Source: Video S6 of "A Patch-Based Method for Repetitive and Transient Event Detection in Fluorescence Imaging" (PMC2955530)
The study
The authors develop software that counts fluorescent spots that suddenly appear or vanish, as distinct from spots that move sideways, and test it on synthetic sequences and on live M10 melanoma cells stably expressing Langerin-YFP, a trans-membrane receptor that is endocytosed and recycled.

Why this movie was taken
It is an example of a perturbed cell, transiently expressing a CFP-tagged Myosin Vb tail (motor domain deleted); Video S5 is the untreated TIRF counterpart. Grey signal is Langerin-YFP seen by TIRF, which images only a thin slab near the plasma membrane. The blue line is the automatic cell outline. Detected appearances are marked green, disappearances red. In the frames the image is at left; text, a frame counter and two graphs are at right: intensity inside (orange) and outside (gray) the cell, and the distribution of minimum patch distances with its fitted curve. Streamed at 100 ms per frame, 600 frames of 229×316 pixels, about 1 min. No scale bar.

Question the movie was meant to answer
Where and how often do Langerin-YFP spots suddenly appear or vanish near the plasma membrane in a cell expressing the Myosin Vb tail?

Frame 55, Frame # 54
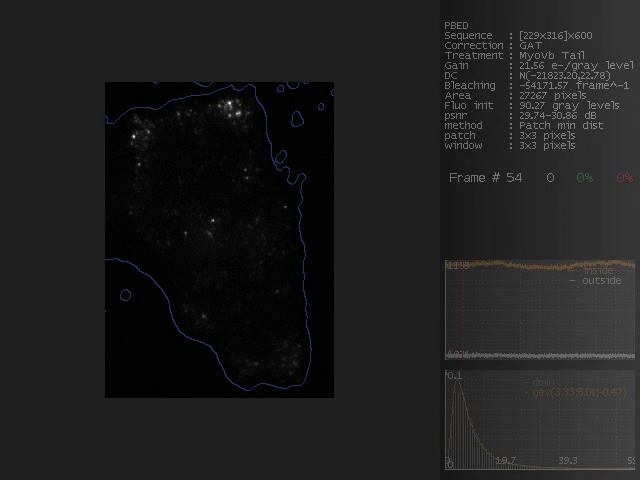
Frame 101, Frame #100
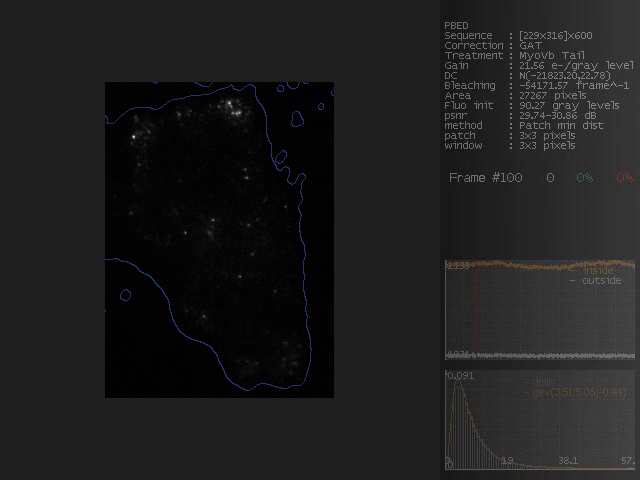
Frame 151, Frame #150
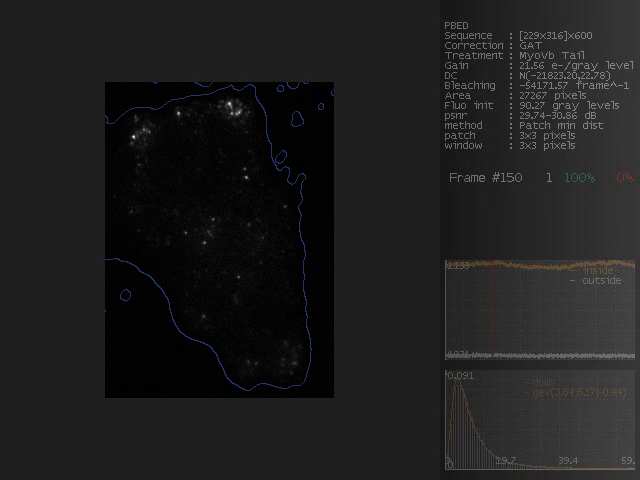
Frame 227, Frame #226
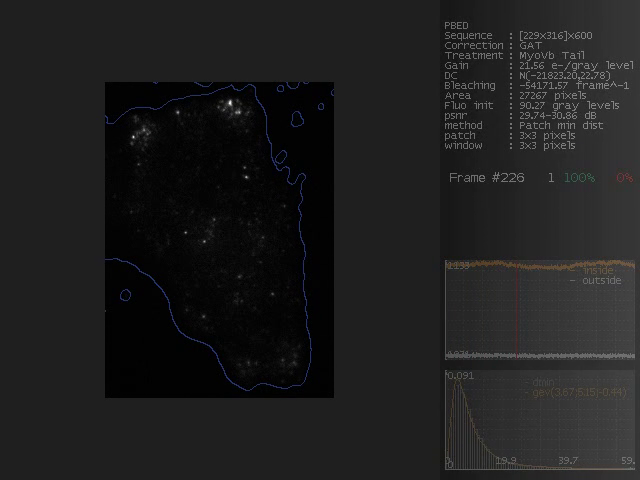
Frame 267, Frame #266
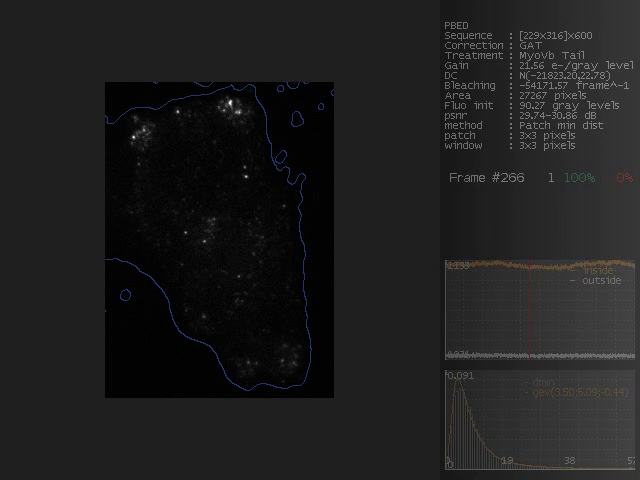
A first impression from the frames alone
Tethered carriers creep coherently on one side of the cell while others stay fixed. Across the contact sheets the brighter pair member moves steadily toward the broad margin, by roughly five raw pixels in about 55 s as read from the panels. The isolated carrier farther along the same edge shifts about two to three pixels inward and the same way. The brightest original carrier in the opposite marginal group, an interior carrier nearer the narrow end and the concave-side carrier stay within about one pixel. A carrier beside the central group seems to move an intermediate distance. Stage drift would move everything equally. A graded motion suggests that held carriers ride a slowly deforming cortex, perhaps retrograde actin flow or retraction of the irregular edge. If so, tethered Langerin carriers work as flow markers, and they stay linked to cortex despite the Myosin Vb tail. The notes mention the pair only; the side-wide gradient is new.

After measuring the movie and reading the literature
Spots drift together mid-cell while margins stay still
In the one Myosin Vb tail cell filmed, receptor-bearing spots near its underside drift together through the middle toward the broad end over a minute while most in the margins and tip barely move, and the one untreated cell filmed the same way also shows spots drifting together.

What could not be tested comes first. No movie here carries an actin label, a nuclear marker or an acute actin or myosin inhibitor in TIRF, and there is one TIRF cell per condition. The motion is seen; its cause is not.

The first reader saw held Langerin carriers creeping along the irregular side while others stayed fixed. The named displacements are broadly right: the bright pair member moved about 5 px toward the broad margin in 49 s, the isolated right carrier 2.5 px inward and the same way, the concave and interior-left carriers about 1 px or less.

The geometry is wrong. Among 98 tracks with the outline masked, the strongest motion is mid-cell: 15 of 16 tracks move toward the broad end faster than 1 px/min, median 5.4, against 8 of 11 on the pair's flank and 2 of 14 on the left. Cross-correlation agrees: the stream fades sideways and halts below the broad margin. The supposedly fixed bright carrier drifts 1.7 px inward. Neighbours agree in velocity far beyond shuffling, and the stream persists but slows through the movie. Stage drift cannot produce still and moving spots in the same frames. A few stream tracks do not follow.

Among tracks of at least 18 s, speed depends on neither brightness nor duration (24 tracks), so longer-held carriers are not special; briefer spots were not tracked. Edge retraction finds no support, though the edge measure is unstable at one threshold.

The untreated TIRF cell, Video S5, also shows locally coherent, partly converging drift, lost beyond 50 px and with a net drift I did not separate from the stage. So, in these 2 of 2 TIRF cells, collective drift does not require the Myosin Vb tail; nothing can be said about whether the tail alters it. Wide-field coherence is weak, and it is not absent under cytochalasin D, which counts against actin if the modalities are comparable.

Best explanation (inference, about 50%): spots ride an inward-flowing ventral actomyosin cortex. Rival (about 28%): the cell body or nucleus shifts and drags the layer beneath it; the fastest zone is a dark area that could be the nucleus. Pixel size was not found; at an assumed 0.16 µm, 7 px/min is about 1.1 µm/min, ordinary for cell flow.

The paper treats motion as a confounder and plots event rates. The nearest study opened plots drift angles of directed Langerin tracks but models particles as independent. Cortical flow is well known, though in Dictyostelium membrane components did not follow it. What is left as new is a shared, graded drift of Langerin spots in one cell, of modest interest.

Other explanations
(1) Forward shift of the cell body or nucleus dragging the layer beneath. For: the fastest zone coincides with a spot-poor dark area that could be the nucleus. Against: S5 vectors converge from several sides; untested, no nuclear marker. About 0.28. (2) Edge retraction. At threshold 3, intensity edges shift a median of 0.12 px or less on three sides and the fastest motion is mid-cell; but at threshold 4 the edge fit is unstable (right-edge upper quartile 6.6 px), and codec blocking limits it. About 0.05. (3) Parallel microtubule transport or a sliding endosomal network. For: some tracks deviate; coherence survives cytochalasin D. Against: smooth graded field. About 0.12. (4) Stage drift, focus or codec as the cause: moving and still spots share the same frames and synthetic shifts are recovered; the still overlay says nothing about the stage. Under 0.05.

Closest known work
Nearest opened: PMC10951932 (passages), Langerin and Rab11 trajectories in TIRF, classed as Brownian, directed or confined, with drift angle of directed tracks plotted relative to the cell centre. Same: Langerin near the membrane, direction to centre. Differs: each particle moves independently in its model and I found no collective velocity field; I did not read the angular result, which could overlap. Left as new: the shared, graded field. PMC12849310 (opened): cortical actomyosin retrograde flow in detached Dictyostelium; its membrane components and surface beads did not move with the flow, which speaks against assuming that membrane spots follow cortex. PMC2533098 (opened): myosin-Vb as a dynamic tether of peripheral endosomes; no flow in the passages read. PMC2912367 (abstract listing only): centripetal actin flow at the T cell synapse.

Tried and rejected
First velocity map included the drawn outline as false still spots; redone with the outline masked. Tests run: neighbour coherence by permutation, sink fit, thirds, synthetic shifts, edge displacement, speed against brightness (rho 0.01, p=0.95) and duration (rho -0.24, p=0.26). Only tracks of 15 or more detections (18 s) were measured, so short-lived spots are untested individually. Tracks of the dim pair member and central upper spot jump between neighbours and are not used. Within the stream several tracks hardly move or go the other way: (155,138) +0.2, (156,144) +1.6, (150,159) -0.3, (85,157) -1.0 px/min in y. Cross-correlation in empty background gives meaningless values, ignored.

